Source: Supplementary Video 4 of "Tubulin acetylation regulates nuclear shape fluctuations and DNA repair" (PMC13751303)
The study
The authors damage DNA in cultured human RPE-1 (retinal epithelial) cells with drugs or radiation, and test what microtubules, and acetylation of α-tubulin by the enzyme αTAT1, do in the nucleus and in the repair of DNA double-strand breaks.

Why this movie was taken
It compares breaks in control cells and in cells made to overexpress αTAT1. Both had 24 h of cisplatin, which damages DNA, before imaging. Grey shows 53BP1–RFP, a protein that gathers in foci at double-strand breaks; each bright spot in the nucleus is a focus. Left panel (i): control. Right panel (ii): αTAT1 overexpression. Spinning-disk confocal z-stacks were taken every 30 s for about 10 min (20 frames); the paper does not say how they were projected or whether this movie was aligned. No clock is printed. A scale bar is drawn at lower right, but its length is not given for the movie.

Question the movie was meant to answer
How do 53BP1 foci behave over 10 min in a control nucleus and in one with extra αTAT1, and do the two differ?

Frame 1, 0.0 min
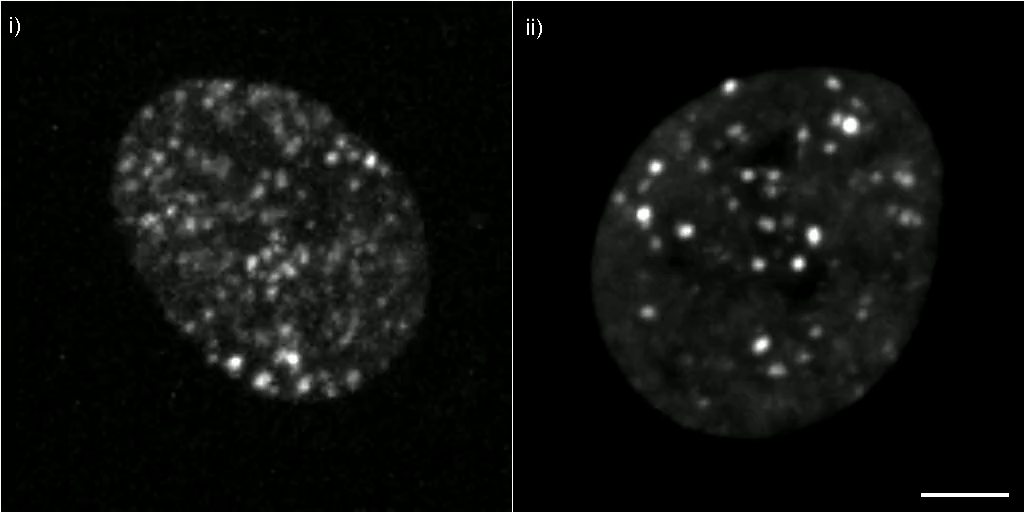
Both nuclei are already well into a DNA-damage response after 24 h of cisplatin. The drug crosslinks DNA, and in other work double-strand breaks arise mainly when replication forks meet those crosslinks (PMC13352966). ATM signalling and histone ubiquitination then recruit 53BP1 to the flanking chromatin, where it limits end resection and favours end joining. A focus is therefore a repair domain around a break, or several clustered breaks, not the DNA end itself. Microtubules normally lie outside the interphase nucleus, but they can push on its envelope or act through LINC complexes, shifting chromatin and the breaks within it (PMC12174318). αTAT1 acetylates lysine 40 of α-tubulin, a mark of long-lived microtubules that better withstand bending (PMC11039541). The experiment asks whether extra αTAT1 changes how foci move, merge or dissolve.

At the start, the control nucleus holds many mostly faint foci crowded over grainy nucleoplasmic 53BP1, with several brighter ones near one end. The αTAT1 nucleus has about half as many resolvable foci, more discrete and some intense, on a smooth background with darker patches that are probably nucleoli. Most foci are about equally wide in the two nuclei, so number and contrast differ more than domain size. Intense foci could reflect clustered breaks or greater 53BP1 loading, but reporter level, cell-cycle stage or display contrast could also contribute. One still frame of one nucleus per condition cannot reveal mobility or establish an αTAT1 effect.

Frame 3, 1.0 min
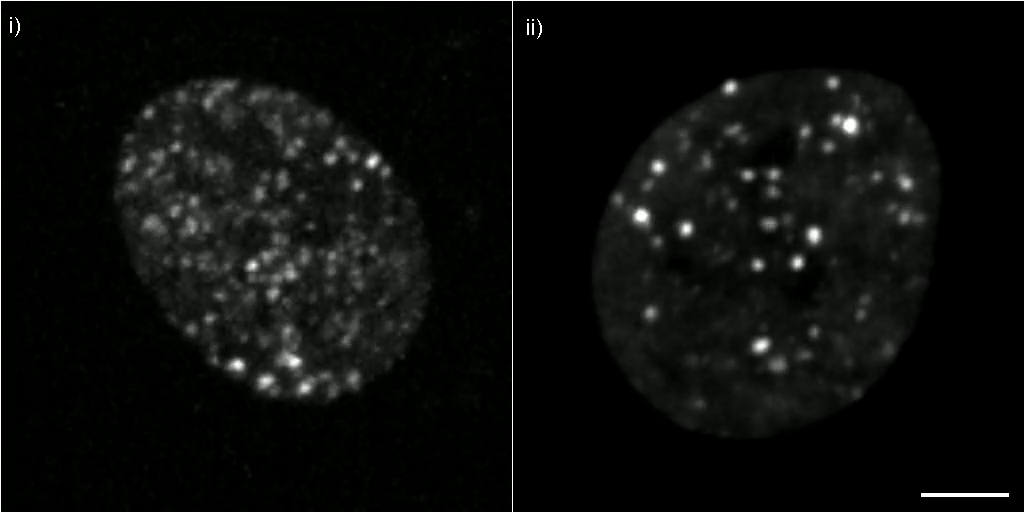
Over this first minute both nuclei keep their repair domains largely in place. 53BP1 molecules can exchange within seconds to minutes in other work, yet the foci they build last far longer, because the modified chromatin around a break keeps recruiting them. The brightest foci in each nucleus can all be matched to their starting positions, with no clear wave of assembly or loss. The diffuse nucleoplasmic 53BP1–RFP signal does fall, by about a quarter with extra αTAT1 and a seventh in the control, probably through bleaching, so dimming alone cannot be read as 53BP1 leaving a break.

In the control, the bright foci at one end and along the opposite edge shift by a fraction of a focus width in roughly the same direction, so much of this is probably slight movement of the whole nucleus. In the αTAT1 nucleus, two neighbouring foci near one edge shift in different directions, suggesting small local chromatin motion, thermal or transmitted through the envelope. The faint control foci change shape and brightness more, including a small cluster that looks rounder, but noise, overlap and movement in depth could explain this. One minute shows no convincing fusion and no clear difference in mobility between the conditions.

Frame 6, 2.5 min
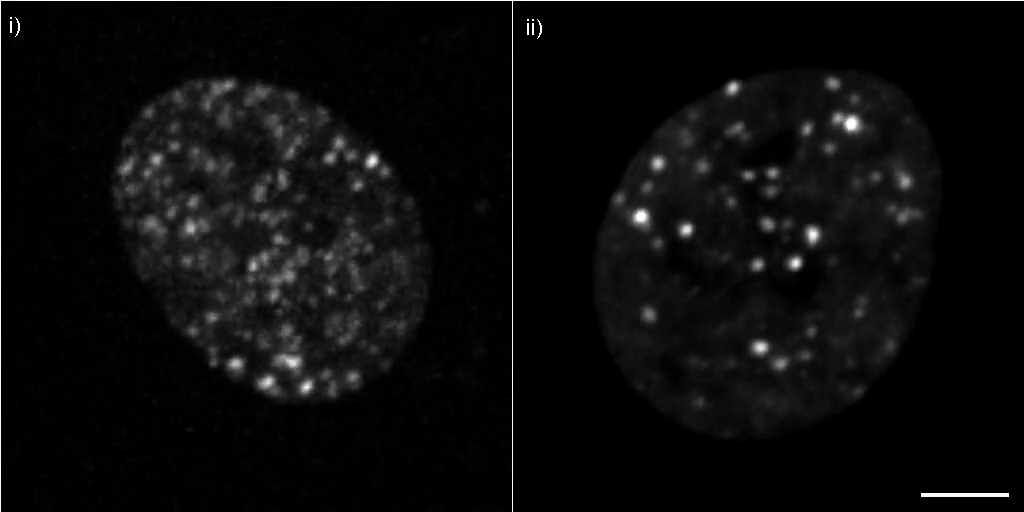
Chromatin is holding the repair domains in confined positions while they jiggle locally. Break-bearing chromatin remains part of a long, tethered polymer, so thermal and ATP-dependent forces usually displace it only slightly over minutes. In the αTAT1 nucleus, one bright central focus shifts and then partly returns, while the focus at the envelope moves slightly along the rim and stays there. These small, differing displacements fit local chromatin motion better than simple drift of the whole nucleus, but cannot show that microtubules drive it.

Neighbouring αTAT1 foci, including the close pair near one edge and the group beside a dark, probably nucleolar region, remain separate, so proximity alone has not led to fusion. In the control, the bright foci at one end also persist. One central control focus dims and smaller ones fluctuate, but 53BP1 exchange, noise or movement in depth could explain this without completed repair. Mobility still does not clearly differ.

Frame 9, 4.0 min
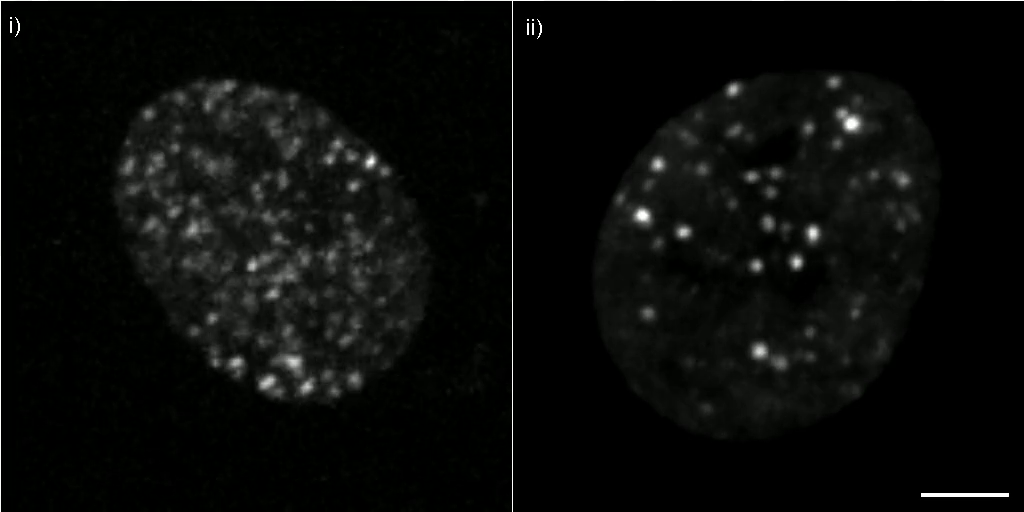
Chromatin continues to confine the repair domains, but in the αTAT1 nucleus neighbouring domains now rearrange. Beside its brightest focus, a small companion swings partway around without merging, while another, fainter focus moves closer over the 1.5 min. Because the brightest focus barely moves, whole-nucleus drift cannot account for this. The clearest change is near the opposite edge, where a row of three touching foci opens within 30 s, between 3.0 and 3.5 min, its middle member dropping out of line. A chromatin segment there probably flexed or turned, though depth changes could contribute and the force is not identified.

This small group also loses about a third of its signal above background. Foci as a whole dim by about a tenth and the nucleoplasm by more, so bleaching explains part; the rest could be net 53BP1 loss or movement in depth, not necessarily completed repair.

The control's bright end foci persist, and most of its fainter ones can also be matched to their starting places. With whole-nucleus motion removed, about a quarter of traceable αTAT1 foci (11 of 45) now lie more than half a focus width from where they began, against 2 of 51 in the control. The two nuclei are starting to differ in mobility, though each is a single cell.

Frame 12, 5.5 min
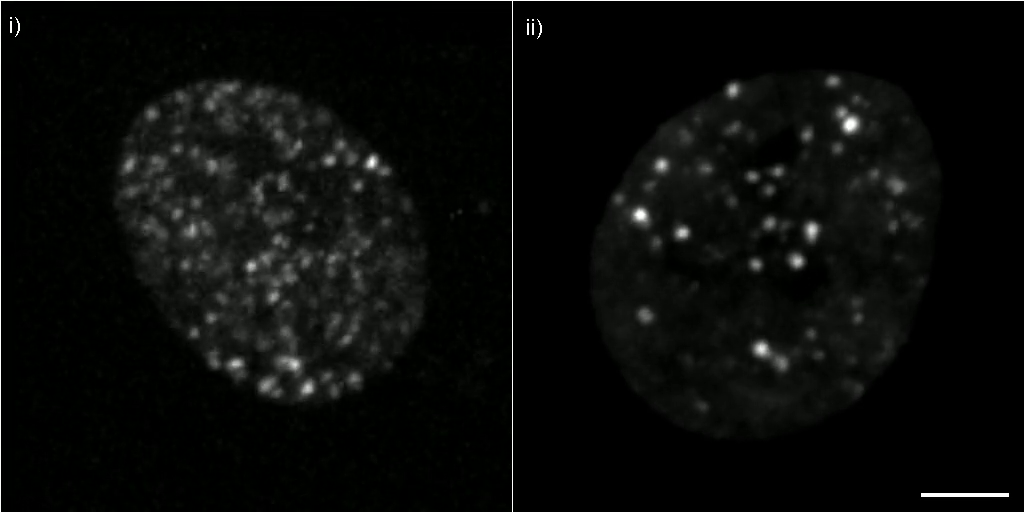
Repair domains stay tethered, but the chromatin carrying them shifts further in the αTAT1 nucleus than in the control. The faint focus that had been approaching the brightest one stops closing in and moves slightly away, which fits chromatin wandering on a tether better than two breaks being drawn together. Near the close pair, a dim focus slides most of a focus width away from it. At the edge opposite the bright rim focus, a two-lobed focus drifts while its neighbour on the inner side hardly moves, and its lobes blur into one broad patch. That could be the start of two domains merging, or only overlap in depth. Among the central foci, a faint spot appears at 5.5 min where none was visible before; new 53BP1 loading or arrival from another depth could produce it. One central focus looks more elongated, perhaps a deforming domain or two unresolved ones.

In the control, the end and rim foci persist, and interior foci also keep their arrangement. Since the start, 14 of 45 traceable αTAT1 foci have moved more than half a focus width, against 4 of 51 in the control. Both nuclei confine their foci, but this αTAT1 nucleus gives them wider territories. One cell per condition cannot show that αTAT1 is the cause.

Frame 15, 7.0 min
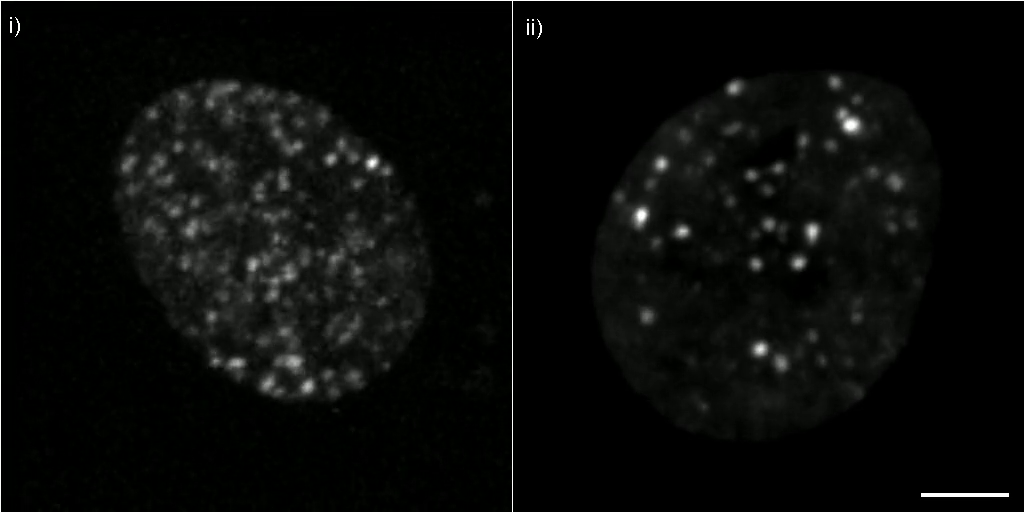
Chromatin still holds the repair domains on tethers, but individual domains in the αTAT1 nucleus change shape. The bright rim focus, round until now, stretches along the envelope to about 1.4 times as long as wide by 7.0 min. A domain being pulled out or a second one emerging from behind it could look like this. Near the opposite edge, the formerly two-lobed focus has become one compact domain as it edges inward; two domains may have coalesced, but overlap in depth is not excluded. The faint spot that appeared among the central foci persists and brightens while the nucleus as a whole dims, so it is not a one-frame flicker, though its source is unknown. A focus bordering the dark, probably nucleolar region shifts about half a focus width along its edge. The close pair near the opposite end remains two distinct domains, and the elongated central focus keeps its shape without dividing.

In the control, the bright rim focus, end foci and several interior groups keep their arrangement. One small focus brightens briefly then falls back, within the flicker of this dense field, so it is not evidence of new damage. Persistence over minutes is common to both nuclei, whereas wandering remains greater with extra αTAT1: 17 of 45 foci are now more than half a focus width from their start, against 2 of 51.

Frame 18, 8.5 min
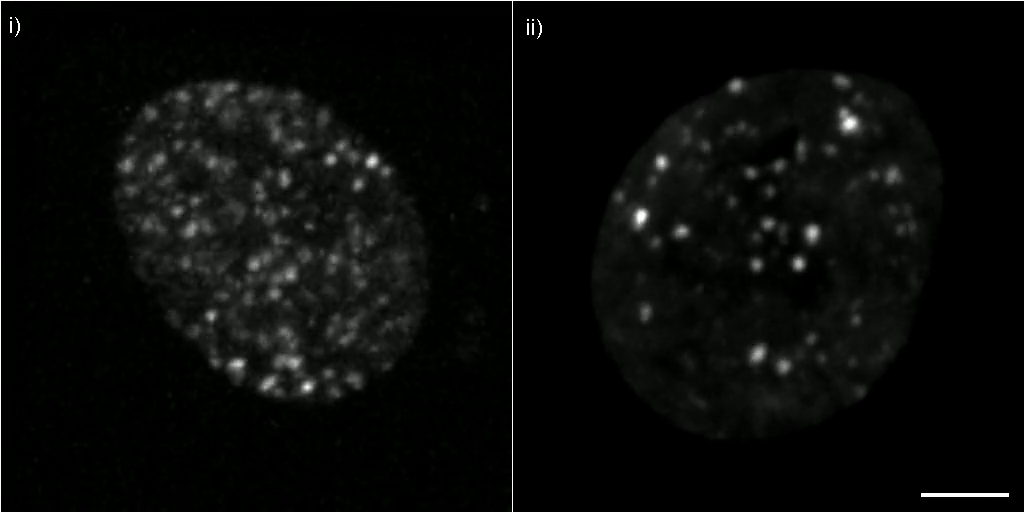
Chromatin keeps the repair domains tethered while local segments still move. In the αTAT1 nucleus, the faint focus bordering the dark, probably nucleolar region slides more than half a focus width along its edge, and a rim focus near the brightest one stretches and shifts by about as much along the envelope. The brightest focus and most of the central group hardly move, so these are again local displacements. The faint focus that once approached the brightest one retreats by about half a focus width, and the close pair near the opposite end widens its gap slightly. Toward the edge opposite the bright rim focus, the compacted focus moves inward, closing on its inner neighbour without touching it. The bright rim focus stays stretched, and the faint spot among the central foci persists. The elongated central focus now looks rounder, which favours passing deformation or overlap in depth over two stable domains.

In the control, a focus just inside the bright rim focus brightens and stays brighter through the interval, while a small one at the far end dims beside a stable neighbour. Net 53BP1 gain and loss could produce this, but so could movement in depth, so neither shows a new break or completed repair. Far fewer control foci have moved more than half a focus width from their start (4 of 51, against 19 of 45), but attributing this to αTAT1 needs many nuclei.

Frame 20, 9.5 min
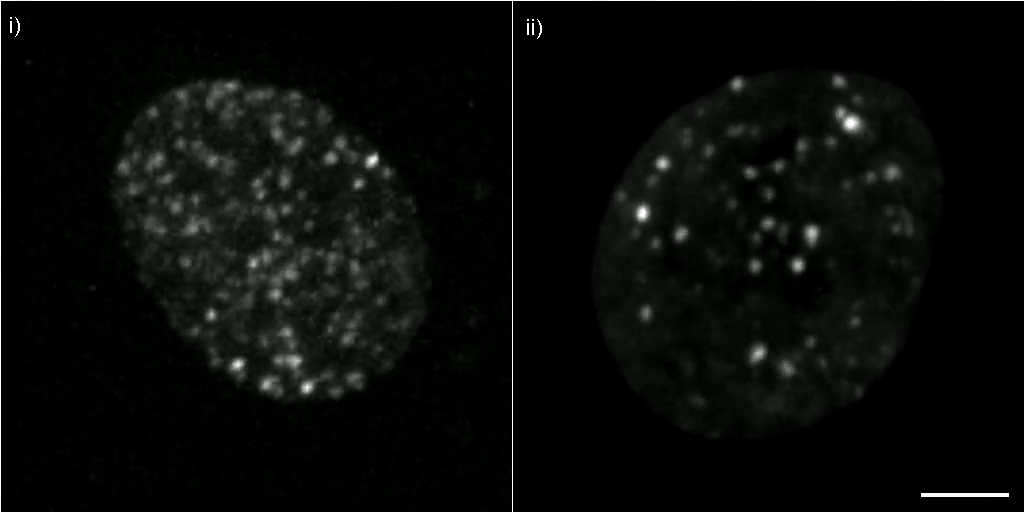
Repair domains end the movie still loaded with 53BP1 and tethered near where they began. In the αTAT1 nucleus, the small companion beside the brightest focus becomes more distinct, and a faint neighbour that had been retreating moves back toward the brightest focus by more than half a focus width. The close pair near the opposite end widens its gap by about a third of a focus width as one member dims. These reversals fit wandering rather than attraction. The stretched bright rim focus becomes more compact, and at 9.5 min a faint separate spot lies beside it. It may have split, or released a neighbour that was unresolved, but one frame cannot decide. The group near the opposite edge now includes an elongated strand, and the compacted focus beside it has not separated again. Most of the central group barely moves.

In the control, the rim, end and several interior foci keep their arrangement, while the dimmer ones fluctuate without a clear trend.

Ten minutes is probably too short to see most of these breaks resolved. With whole-nucleus motion removed, the typical αTAT1 focus ends about half a focus width from its start, the typical control focus about a quarter; 21 of 45 and 4 of 51 have moved more than half a width. Foci were therefore more mobile in this αTAT1 nucleus, but differences in focus number and background predate the movie, and one nucleus per condition cannot establish αTAT1 as the cause.

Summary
Cisplatin crosslinks DNA, and double-strand breaks arise mainly when replication forks meet those lesions. Modified chromatin around each break then recruits 53BP1. At 0 min both nuclei already carry many such repair domains: crowded in the control, about half as many and more discrete with extra αTAT1. Through 9.5 min the tethered chromatin holds most control domains near their starting positions, though several fluctuate in brightness. The αTAT1 domains wander more. A close pair near one end narrows its gap until about 4 min, then widens it by 9.5 min without fusing. A faint focus near that pair drifts nearly two focus widths, another slides along the probable nucleolus, and a lateral group opens abruptly between 3.0 and 3.5 min. A few domains also change form: a two-lobed lateral focus becomes one by 7 min, a faint central spot appears at 5.5 min and stays, and the bright rim focus stretches from about 6.5 min and shows a faint separate neighbour at 9.5 min. Overlap or movement in depth could explain each, so none is proven fusion, new damage or splitting. Diffuse 53BP1–RFP signal halves in the αTAT1 nucleus and falls by a quarter in the control, mostly within 4 min and probably by bleaching, so dimming is weak evidence of repair. There is no widespread clearance. Microtubules were not imaged, so the source of the force is unknown.

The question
Foci persist and stay confined in both nuclei for 10 min, but they roam further in the αTAT1 one. With whole-nucleus motion removed, 1 min displacements are alike. From about 4 min the nuclei diverge: by 9.5 min the typical focus lies about half a focus width from its start with αTAT1 and a quarter in the control, and 21 of 45 against 4 of 51 have moved more than half a width. Mean squared displacement over 6 min is about three times larger with αTAT1, then levels off, as expected for a wider but still limited territory. Crowding in the control does not explain this, because the same tracking recovers comparable motion in an equally crowded simulated nucleus. If their scale bars mark equal lengths, two control nuclei in the paper's other movies (1 and 9) resemble this control, while a third (movie 2) falls between. The movie therefore shows greater mobility in this αTAT1 nucleus, but one cell per condition, visible variation between controls, different backgrounds and unmeasured depth prevent attributing it to αTAT1.

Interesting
First, several αTAT1 foci border dark, probably nucleolar regions throughout. They could mark breaks in perinucleolar heterochromatin or ribosomal DNA, or simply chromatin around a space that excludes 53BP1. Confidence in the location is moderate, in its meaning low. Nucleolar staining with rDNA FISH, compared against randomised positions, would test it.

Second, the αTAT1 nucleus combines sparse, intense foci with a smooth background, although most foci are no wider than the control's. It might have clustered breaks, or be in G1 with 53BP1 bodies inherited from replication stress; reporter level could also matter. The difference in number and background is clear here, its cause unknown. Cyclin A, EdU and γH2AX staining in cells matched for 53BP1–RFP level would help.

Third, the possible merging of the lateral two-lobed focus hints that wandering breaks may sometimes meet, while the wandering itself is no greater near the envelope than in the interior. Envelope forces might be transmitted deep into chromatin, or the motion may arise within it. Confidence is low. Three-dimensional tracking with a lamina marker, with and without nocodazole or LINC disruption, would test this.

